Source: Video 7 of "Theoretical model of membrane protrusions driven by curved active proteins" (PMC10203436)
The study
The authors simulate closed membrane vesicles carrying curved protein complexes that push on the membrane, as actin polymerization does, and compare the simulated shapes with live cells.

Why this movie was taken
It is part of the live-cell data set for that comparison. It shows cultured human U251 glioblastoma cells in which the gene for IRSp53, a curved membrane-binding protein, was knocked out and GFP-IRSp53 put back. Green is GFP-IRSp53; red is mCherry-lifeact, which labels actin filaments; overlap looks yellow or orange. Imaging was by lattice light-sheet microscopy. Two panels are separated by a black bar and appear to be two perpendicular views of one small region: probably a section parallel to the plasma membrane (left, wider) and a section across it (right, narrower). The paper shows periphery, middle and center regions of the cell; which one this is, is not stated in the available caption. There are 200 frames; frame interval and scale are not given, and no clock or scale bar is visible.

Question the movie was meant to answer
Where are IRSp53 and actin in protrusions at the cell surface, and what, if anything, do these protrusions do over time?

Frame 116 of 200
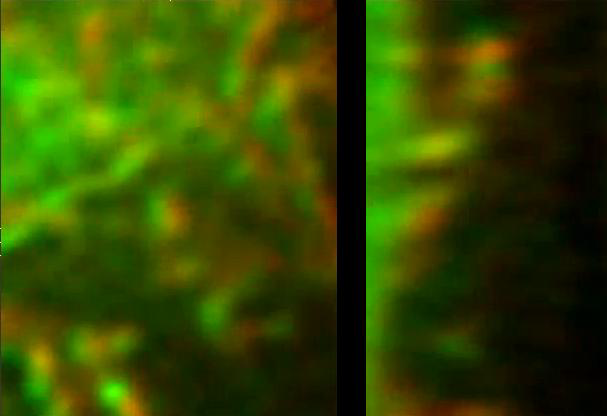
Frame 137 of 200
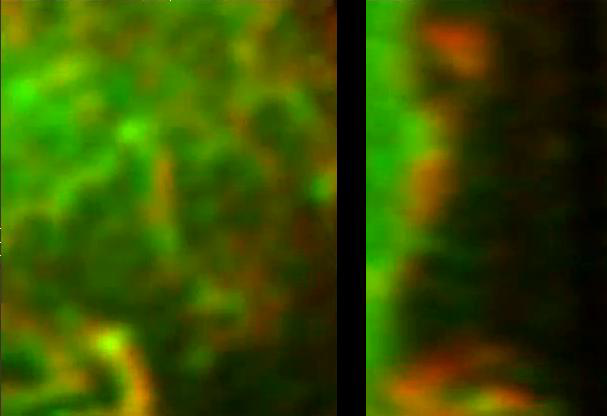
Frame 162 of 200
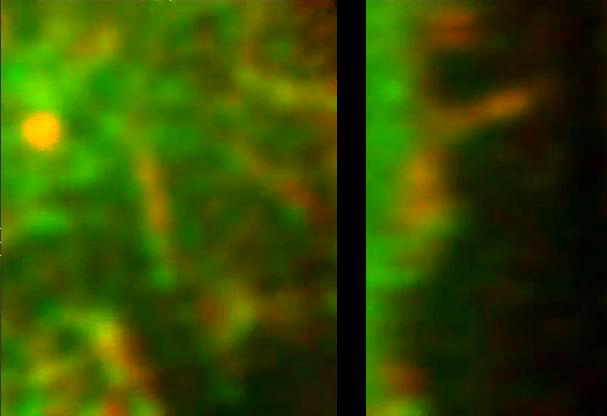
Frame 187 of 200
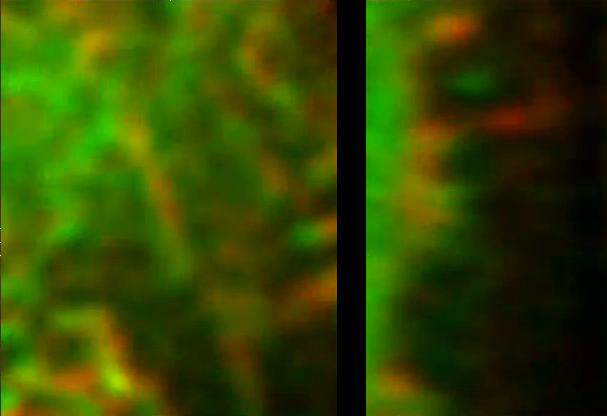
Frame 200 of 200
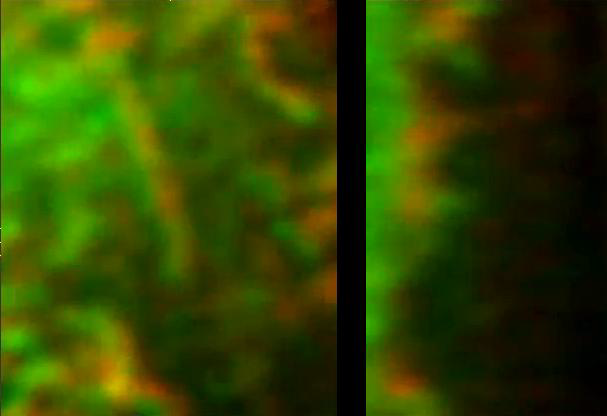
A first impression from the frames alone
Two neighbouring protrusions on the same ridge partition IRSp53 in opposite ways. Seen: the finger goes from two-label (160-165) to almost only lifeact (177-194). Over the same frames the blunt mound next to it keeps an IRSp53 layer outside its actin, and by 194 the mound has a short pointed extension that still carries IRSp53. Because both are in the same frames, global bleaching or scaling cannot explain the difference. Inference: IRSp53 may be retained on low, broadly curved or early protrusions and left behind by a fast or bundled shaft. That is notable because an I-BAR protein might be expected to favour the slender tube. Alternatives are too little membrane in a thin shaft for GFP to be detected, or retention of different actin regulators.

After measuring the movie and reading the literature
One finger loses IRSp53 signal behind its tip
In one growing cell-surface finger the membrane-bending protein IRSp53 moves outward as a band that for about ten frames runs ahead of the actin, and the stalk left in view has little of it; the neighbouring 'mound' keeps its IRSp53, but it overlaps a second finger lying along the surface, so this movie cannot show that the two shapes sort the protein in opposite ways.

First, what cannot be settled: whether IRSp53 per membrane area differs between finger and mound. There is no membrane marker, and only one pair exists. The earlier finger in this movie also does not follow the pattern: its green fell and returned, and it had no green tip. The claim is therefore about one finger.

That finger does change colour. Its local green-to-red ratio falls from 0.52 at frames 156-160 to 0.19 at 172-174 and about 0.12 later, where green is no longer distinct from background. A wider section agrees. Cell-body green and the mound stay nearly constant, so bleaching or scaling is not enough. Until frame 168 green is flat while red nearly doubles: the early change is actin arriving. Green falls afterwards. A joint drop at 174/175 may be partial exit from the imaged slab.

The green moves outward as a front, 4.6 pixels per frame. Its edge is 13-32 pixels beyond actin in 4 of 8 sampled times (164-173), but level with or behind it at 155-161. It then reaches the end of the view. The shaft left in view is red. No cap is seen after 187, so later loss from the tip is possible.

The mound is hard to call a separate shape. The section view is a projection of a strip of the left panel (match up to 0.86), in line with the slab in Figure 9F. In the mound's own rows red matches best where an in-plane rod lies (0.82), and that rod has green beyond actin in 11 of 11 samples. I infer that the mound is largely this filopodium. Against this, the green match is only 0.52, and green peak heights differ by 30-50 pixels in 5 of 13 samples, so separate IRSp53-bearing membrane may be present. The green point at 189-198 is real.

The paper already reports IRSp53 at tips and fragmented along shafts in this region. I-BAR leading actin is published, and ENA moves on with new tips while dropping at the base. In Movie 6 tip spots appear in some frames only, by eye. In 3 of 3 movies the ratio falls with height near the surface, but it rises again in the top bins of Movies 6 and 8. What remains new is the order of events in one finger. Its cause is untested. Interest is low.

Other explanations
1. True opposite sorting by shape. For: same frames, mound green nearly stable while shaft green reaches the floor; mound green not well matched to the rod. Against: 1 pair, no membrane marker, red of mound matches the rod (0.82). About 0.15.
2. Ageing: IRSp53 leaves a maturing filopodium, including the tip. For: green falls after actin has accumulated; no cap after 187. Against: tip was at the panel edge; the other finger regained green. About 0.12.
3. Geometry or optics: partial exit from the slab, dim panel edge, channels not simultaneous. For: sudden 174/175 drop, the other finger's green returning, darkening to the right, parallel red and green streaks in Movie 6; rod drift toward x 170-180 may explain the mound's late red loss. Against: ratio had fallen from 0.52 to 0.19 before 175. About 0.18.
4. Thin shaft below GFP detection. Against: same shaft was detected at G about 25 with similar red (48); but width was not measured, so thinning is not excluded. About 0.04.
5. Bleaching or scaling: cell-body green about 140 at frame 160 and 131-138 at 188-194; not enough. About 0.01.

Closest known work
NEAREST: PMC10203436 (opened), same movie: IRSp53 at tips, fragmented along shafts. Left as new: only the time course in one finger (actin gain first, then green loss).
PMC2682576 (passages read): GFP-I-BAR with mCherry-actin; actin transiently lags advancing I-BAR in 2.4% of filopodia; full-length IRSp53 cited as enriched at tips. Different: isolated I-BAR, B16F1 cells.
PMC5626553 (passages read): ENA signal travels on with the new tip while dropping at the base. Same kinetics, different protein and cell.
PMC6385187 (passages read): full-length IRSp53 at lateral edges of filopodia, close to actin only at tips; Dynamin, Mena, Eps8 recruited in sequence. No loss of IRSp53 over time in the passages.
PMC4634128 (passages read): I-BAR sorting non-monotonic with curvature, separate domains on a tube in vitro.
PMC3140970, PMC11082164 (passages read): IRSp53 partners in filopodium initiation; no matching time course.

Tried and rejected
Could not be run: membrane-normalised IRSp53 and views of adjacent planes. First kymograph script returned nothing, rewritten. Rejected as whole cause: bleaching or rescaling, mis-centred channels. Came out mixed: peak height of rod versus mound (red within 2-27 px, green 1-50 px), and G/R by height (top bins rise). Eight searches gave no title or opening reporting timed loss of full-length IRSp53 from shafts.

